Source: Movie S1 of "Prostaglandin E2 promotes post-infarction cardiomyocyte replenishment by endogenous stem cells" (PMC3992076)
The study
The authors use mice with experimental heart infarction, and cells isolated from mouse hearts, to test what COX-2 and its product prostaglandin E2 (PGE2) do to endogenous cardiac stem/progenitor cells.

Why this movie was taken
It belongs to the cell culture part. Hearts were minced, digested with collagenase and dispase and passed through a 40-µm filter, giving a "small cell" fraction depleted of cardiomyocytes. Cells were plated on fibronectin in serum-containing medium; in the described protocol, medium was changed 3 days after plating and 10 µM PGE2 was then given for 3 days, with staining on day 10. The movie is a single panel of transmitted light, with no fluorescent marker; the brownish colour is not a stain described in the paper. The file has no caption; that it shows the PGE2-treated small cells is inferred from the text. Mouse genotype, day of filming, frame interval, playback speed and scale are not given, and no structure is labelled.

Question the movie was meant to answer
What do cells in this culture look like after PGE2 treatment, and do any of them show spontaneous activity during filming?

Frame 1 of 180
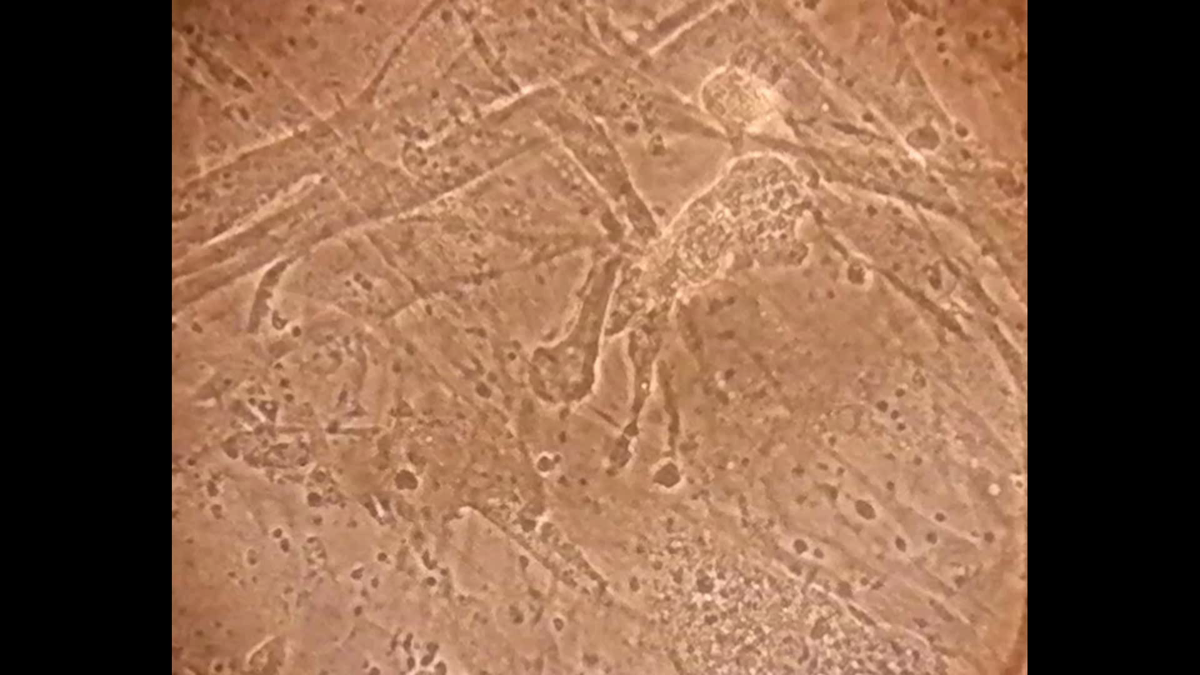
This culture holds the small cells of a mouse heart, filtered away from most of the large, rod-shaped cardiomyocytes and regrown on fibronectin. Such fractions usually contain fibroblasts, endothelial and mural cells, immune cells and a few progenitors, perhaps with some small surviving myocytes. PGE2, made downstream of COX-2, acts on these cells through EP receptors; EP2 and EP4 raise cAMP. The experiment asks whether exposed cultures contain cells that behave like heart muscle. A working cardiomyocyte depolarises, admits calcium, releases more from its sarcoplasmic reticulum and shortens its sarcomeres, then relaxes as calcium is pumped away. Rhythmic shortening would therefore be strong functional evidence of a muscle phenotype, though not of the cell's origin.

The cells have attached and spread into a dense, mixed layer. Long, strap-like cells or bundles cross above flatter cells, which are probably fibroblast-like. In the centre lies a thick granular body, either one large cell or a compact cluster. Several stout strands lead from it or abut it, some ending in bulbs; the broadest has a smooth outline and could be a process or a separate elongated cell. Small dark, rounded bodies scattered over the layer could be loosely attached cells, dying cells or debris. No striations are resolved, so shape alone identifies no myocyte, and a single frame cannot tell whether any cell is contracting.

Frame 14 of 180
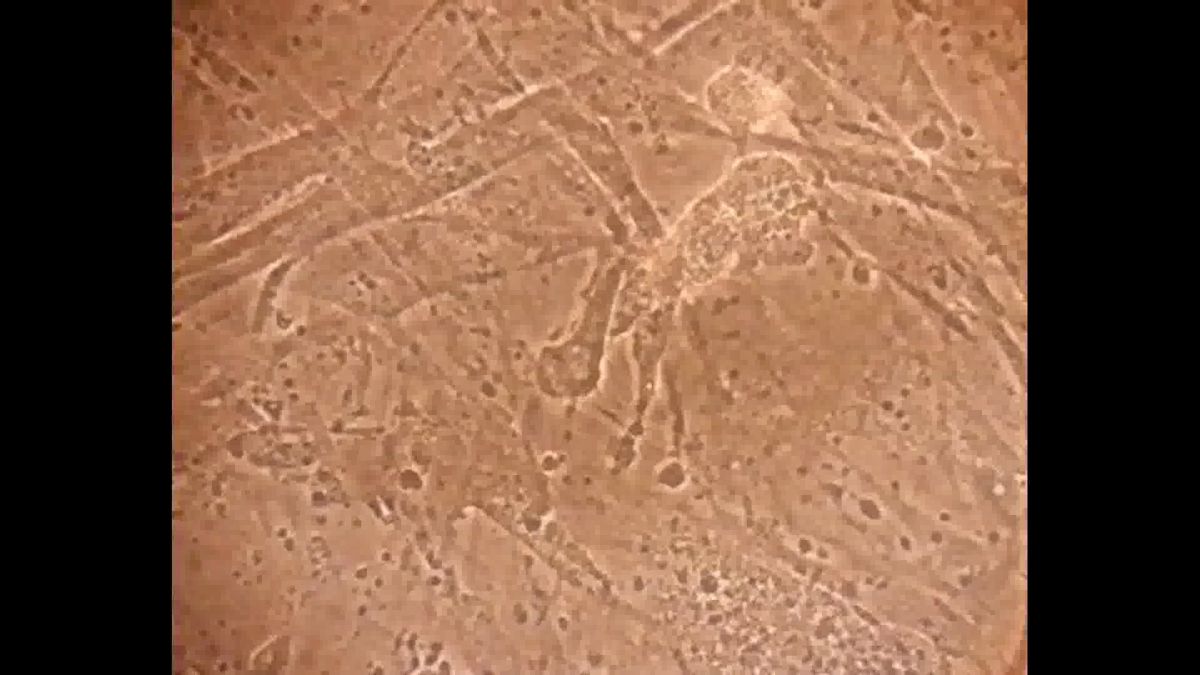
A contraction begins in the bulb-ended structure beside the granular body. It lies at rest from the start, keeping its length through frame 13, and then shortens by about 4% of its length in one frame step. The bulb is drawn in toward the shaft while the opposite end, next to the granular body, is drawn the other way. In the current frame the whole layer has also shifted together, which is the dish or camera, but the shortening stands out against the two thinner processes and the dark bodies nearby.

Shortening from both ends toward the middle is what an activated contractile cell does when its ends are only loosely held: myofilaments along the shaft slide and pull both ends inward. This suggests that the structure is probably a cell in its own right, lying against the granular body, and not a passive process pulled by it. If it is muscle, a depolarisation has just admitted calcium and triggered release from the sarcoplasmic reticulum. So far it is a single twitch, and only relaxation and repetition would make it beating.

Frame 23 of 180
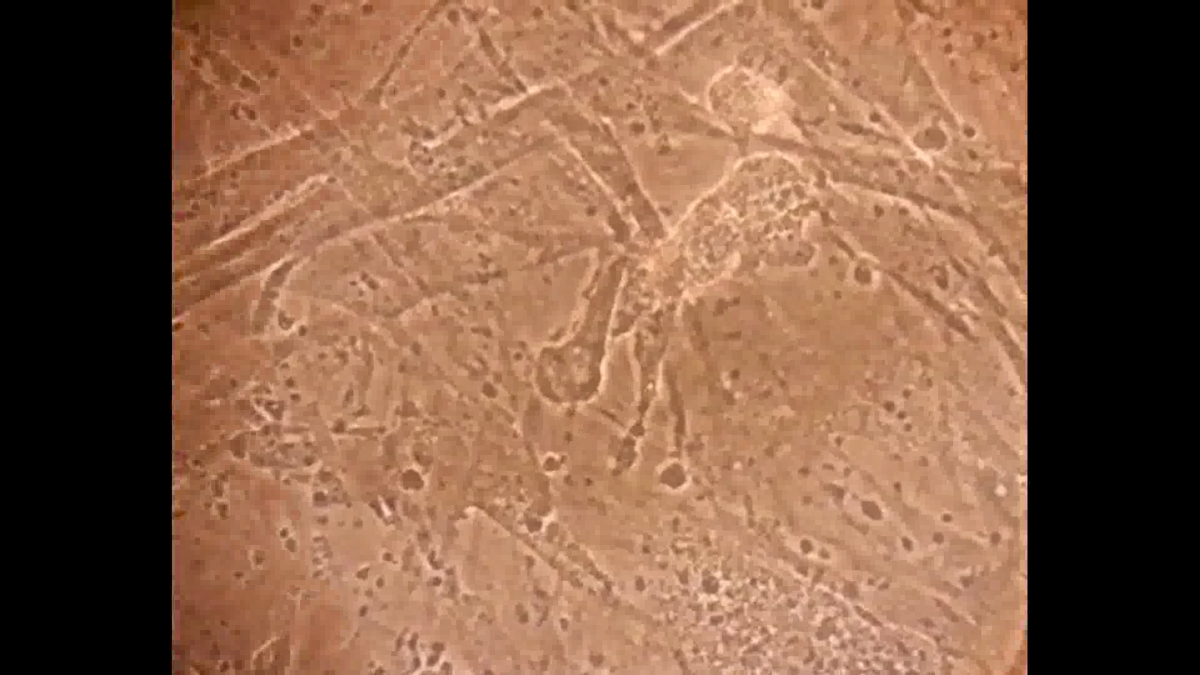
The bulb-ended cell completes its contraction and relaxes. It reaches its shortest length near frame 16, about 6% below rest, holds close to that for two or three frames, and lengthens back to nearly its resting length by the current frame. The bulb and the far end move apart again together, while the two thinner processes beside it barely move.

The rise is quicker than the return: most of the shortening came in one to two frame steps, the lengthening in about five. That asymmetry is typical of striated muscle, where calcium release switches on cross-bridges almost at once and relaxation waits for calcium to be pumped back into the sarcoplasmic reticulum and expelled from the cell. Elastic elements and attachments then restore the length. Actomyosin retraction of a non-muscle process would usually be slower and would not reverse so promptly, but without a frame interval speed alone cannot decide it. Most of the layer stays quiet, so the activity is local, not a wave through coupled cells.

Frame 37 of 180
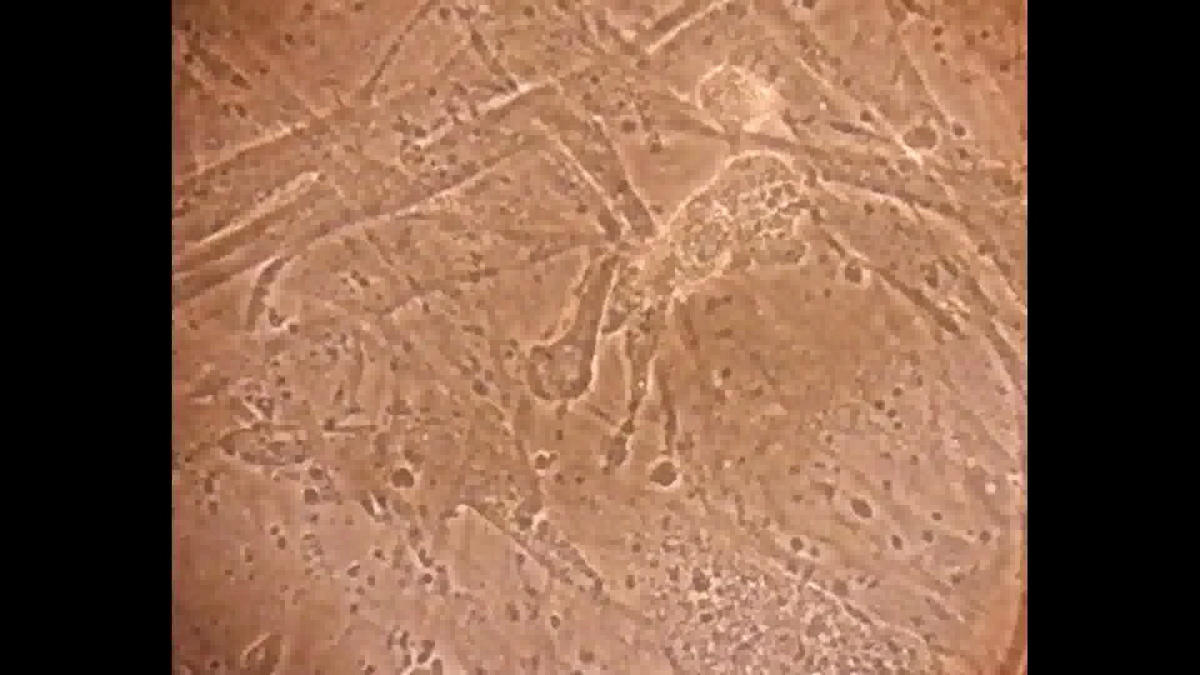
The bulb-ended cell contracts a second time. After lying at rest for several frames it begins to shorten at frame 29, is about 5% shorter by frame 31, and is almost back to resting length by the end of the interval. Both ends again converge on a nearly still point about midway along the cell, and they retrace the same paths as in the first contraction.

A repeat at the same site, with the same fast shortening and slower relaxation, is what spontaneous beating looks like. The second beat starts 15 frames after the first. The middle of the granular body and the strap-like cells away from the beating cell do not shorten, and everything also drifts sideways together, which is the dish or camera. The simplest reading is one electrically active, muscle-like cell that depolarises on its own, probably with calcium driving each twitch, although neither voltage nor calcium is recorded here.

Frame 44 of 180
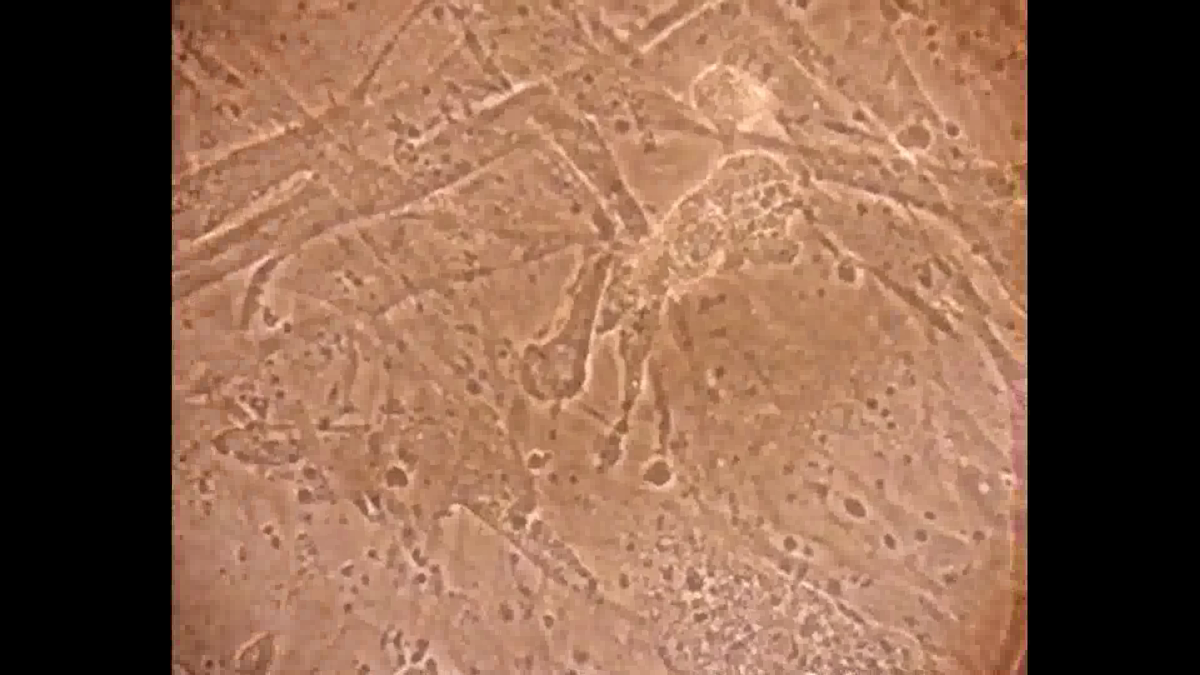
The bulb-ended cell rests between beats. Both its ends hold their relaxed positions throughout this interval, and no other cell shortens. The sideways displacement is shared by the flat layer and the dark bodies, and it wavers back and forth, so it belongs to the dish or camera.

In a spontaneously active heart cell such a pause is the diastolic phase: calcium has been cleared, cross-bridges are detached, and the membrane drifts back toward threshold through pacemaker currents or calcium leaking from the sarcoplasmic reticulum. Which of these sets the pace here cannot be told from shape. The unchanged outlines of the surrounding cells suggest that their tension is balanced by their adhesions, as expected of a spread stromal layer, although quiescent muscle cells would look the same.

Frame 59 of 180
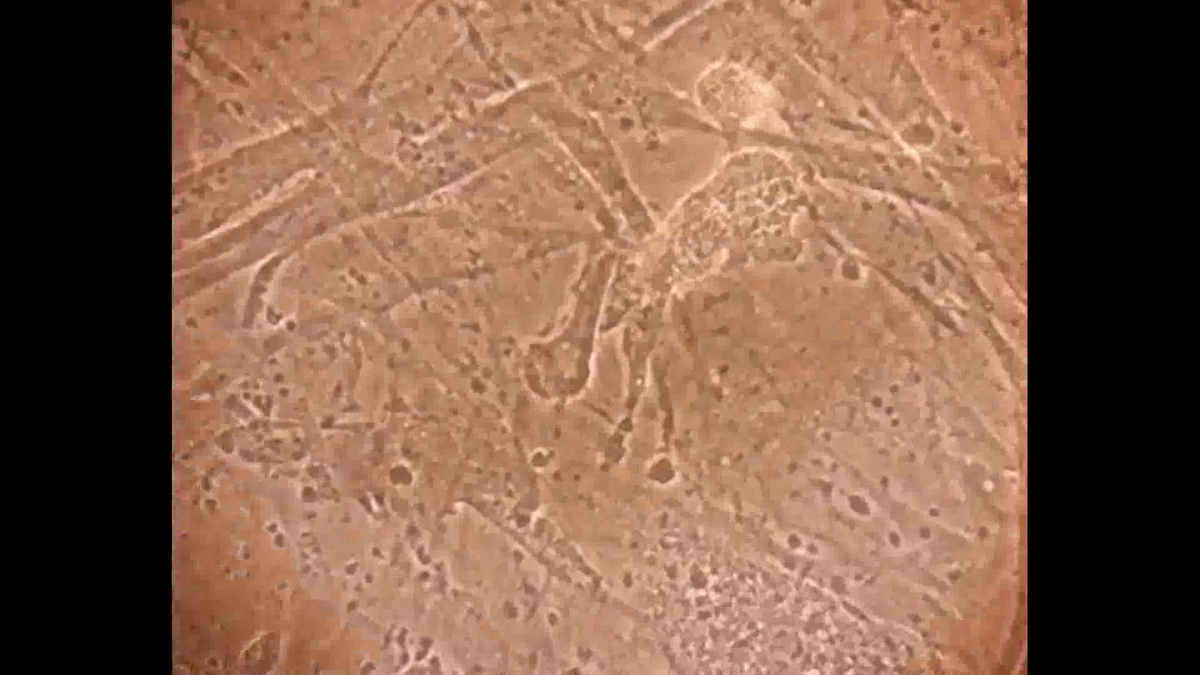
The bulb-ended cell beats a third time. It stays relaxed until about frame 51, then shortens abruptly at frames 52–53 to about 7% below its resting length, and has relaxed almost completely by the current frame. The pause before this beat is longer, 24 frames from the previous onset compared with 15 before, so the rhythm is irregular. The shortening is also somewhat larger. More complete refilling of the sarcoplasmic reticulum during a long pause could cause that, but one beat cannot show it, and the sampling may have missed the peak of earlier beats.

The granular body does not contract: its upper margin and compartments stay put while the beating cell's adjacent end pulls away and returns. The two are therefore mechanically distinct. The granular body holds many small, rounded compartments, perhaps vacuoles, lipid droplets or closely packed small cells, whose sharpness varies with the image coding and not with the beat.

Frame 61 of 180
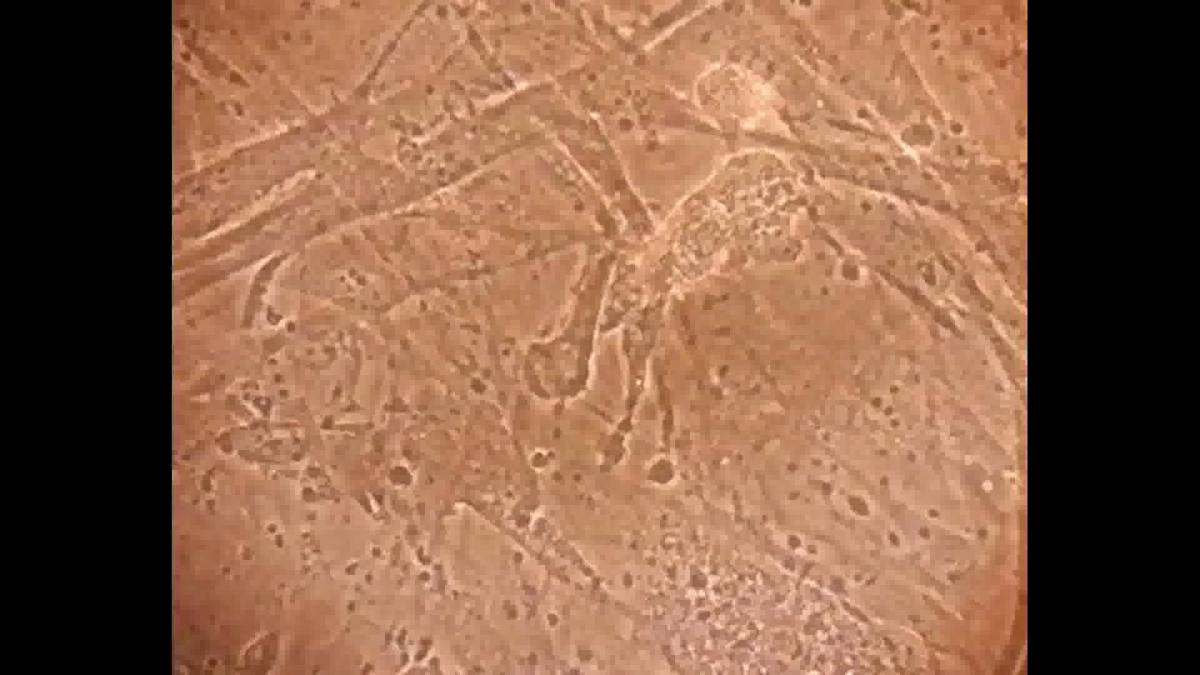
The bulb-ended cell is at rest over this very short interval, having just finished relaxing from its third beat. Its two ends, the thinner processes and the strap-like cells keep their spacing from the dark bodies around them. The abrupt shift in tone and fine texture across the whole layer is a refresh of the image coding, not a response of the cells.

That refresh is a useful check: it alters texture everywhere at once yet leaves the bulb-ended cell's length almost unchanged, whereas each beat moved the two ends of that one cell toward each other. The compartments inside the granular body look less crisp after it while the outline stays fixed, which supports reading their flicker as coding and not as moving contents. The beating cell is probably in its diastolic pause, rebuilding its calcium stores and drifting toward the next depolarisation.

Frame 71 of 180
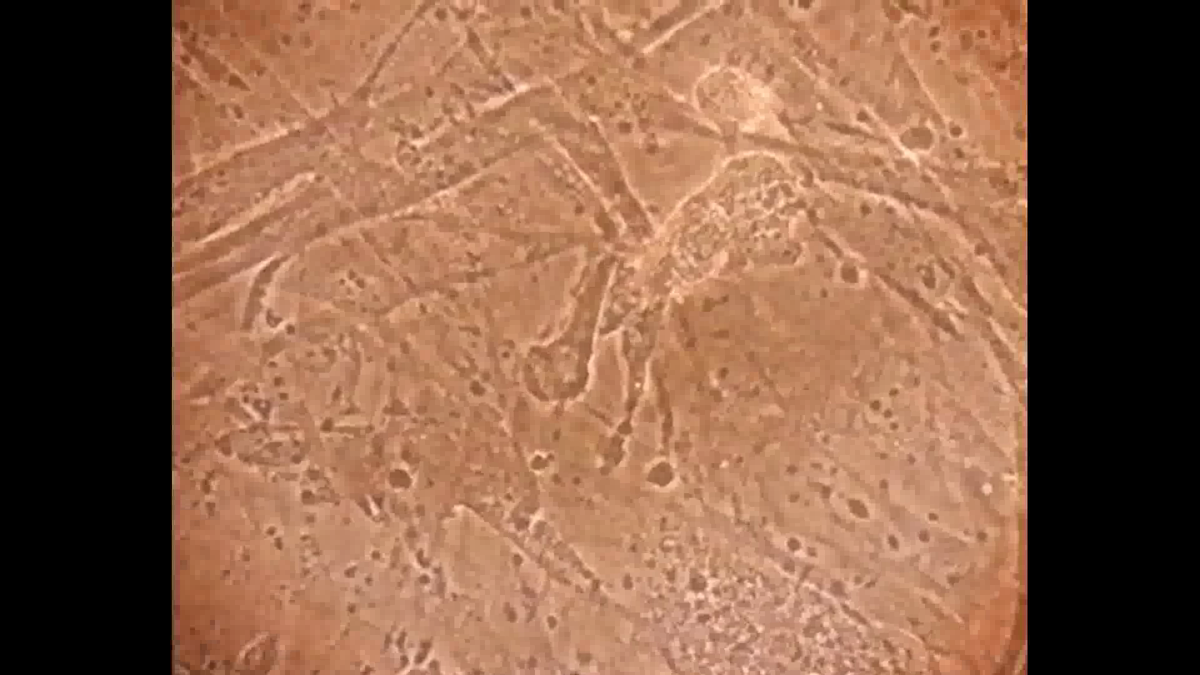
The bulb-ended cell beats a fourth time. It starts to shorten at frame 64, is about 5% shorter at frames 65–66, and is back near its resting length by frame 68, so it is relaxed again in the current frame. This beat follows the third by only 11 frames, compared with 24 for the one before, so the spontaneous rhythm is clearly uneven. It is also smaller than the third, although with coarse sampling the peak may fall between frames.

The dark bodies away from the beating cell hold their places relative to the flat cells, apart from a slight displacement shared by the whole layer, so they are probably stuck down. That makes them useful markers: a strongly contracting neighbour would tug them, and the distant ones are not tugged. The beat therefore stays with one cell, with no sign of a second contracting focus among the flat cells.

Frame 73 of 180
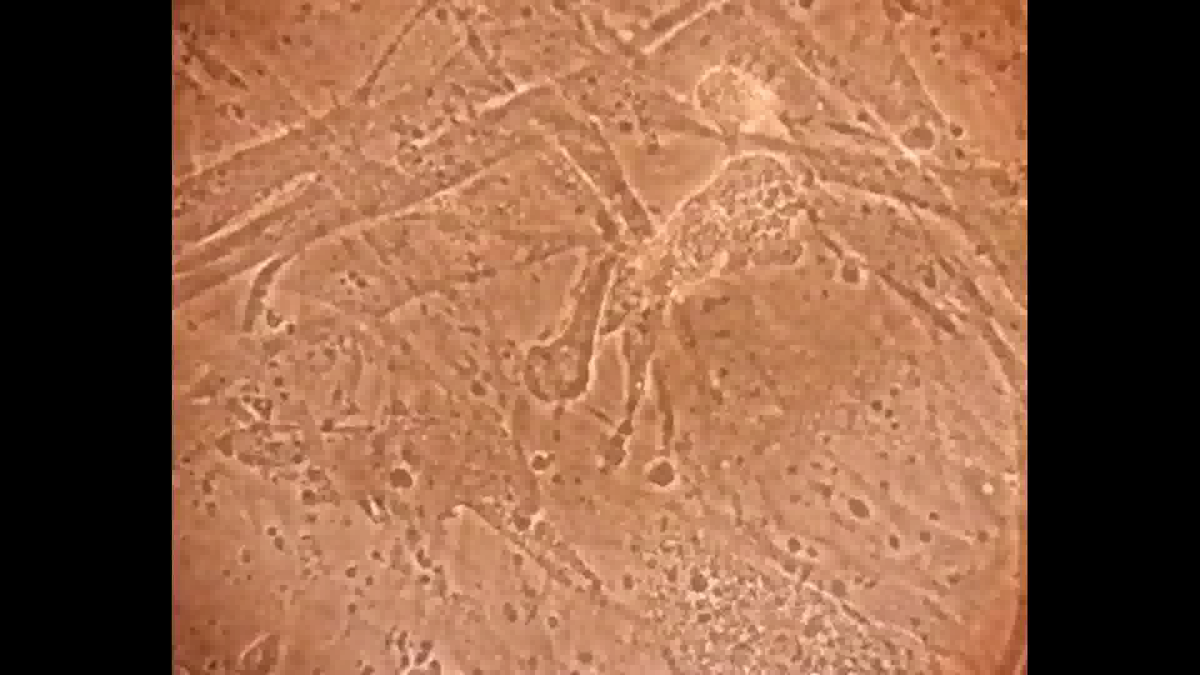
The bulb-ended cell stays relaxed over this very short interval, in the pause after its fourth beat, and no other cell shortens. Its two ends, the thinner processes and the granular body keep their positions, and the dark bodies keep their spacing on the flat cells. The whole layer changes tone and texture in one step, including bare areas between cells, so this is another refresh of the image coding. The neck and rim of the bulb look more sharply drawn after it, but its tip has not moved inward, so the cell has not contracted.

Two frame steps are shorter than any interval between beats so far, so rest here says nothing about the rhythm stopping.

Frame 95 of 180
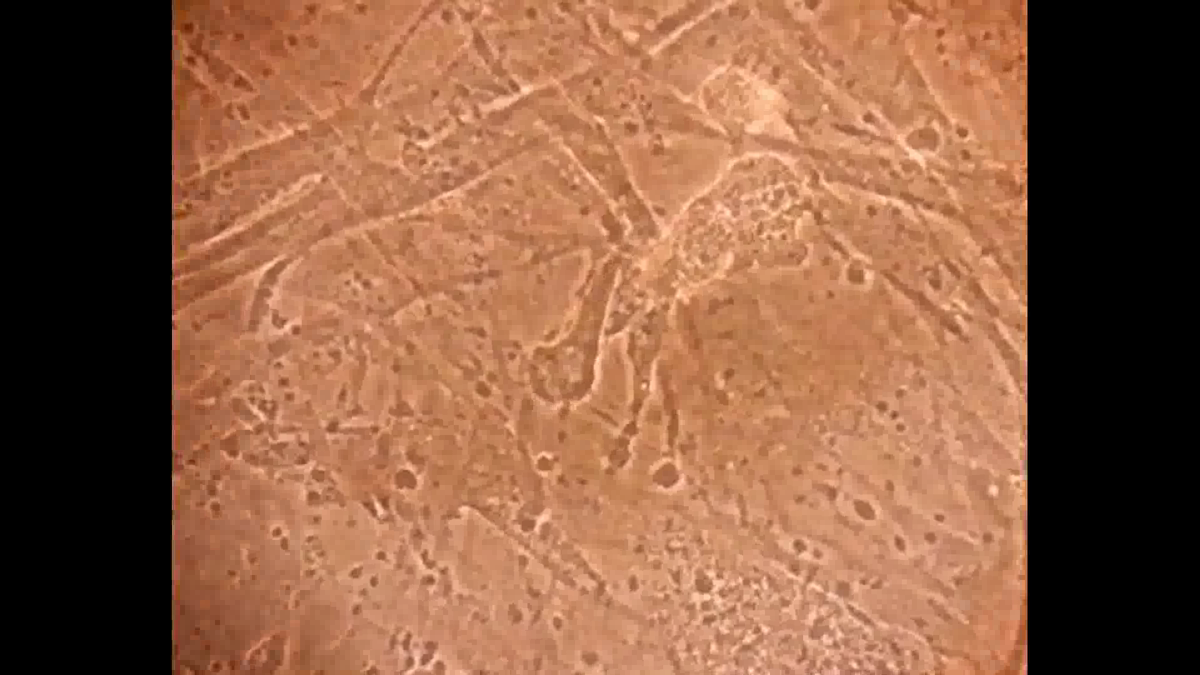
The bulb-ended cell beats twice in this interval. It shortens at frame 76, reaching about 7% by frames 77–78, relaxes over the next several frames, then shortens again from frame 86 to about 5% near frame 88 and is relaxed by the current frame. These fifth and sixth beats start 12 and 10 frames after the ones before them, the shortest spacings so far, so the cell is firing faster here than earlier.

The fifth beat is about as large as the third although its pause was half as long, so the pause length does not by itself explain the size of a beat. Beat-to-beat variability is normal even in true pacemaker cells; in isolated guinea-pig sinoatrial cells it has been traced mainly to the calcium clock, with the hyperpolarisation-activated current steadying the rate (PMC4062511). A similar source is possible here but not shown. The granular body, the thin processes and the flat cells far from the beating cell show only shared drift and changes in shading.

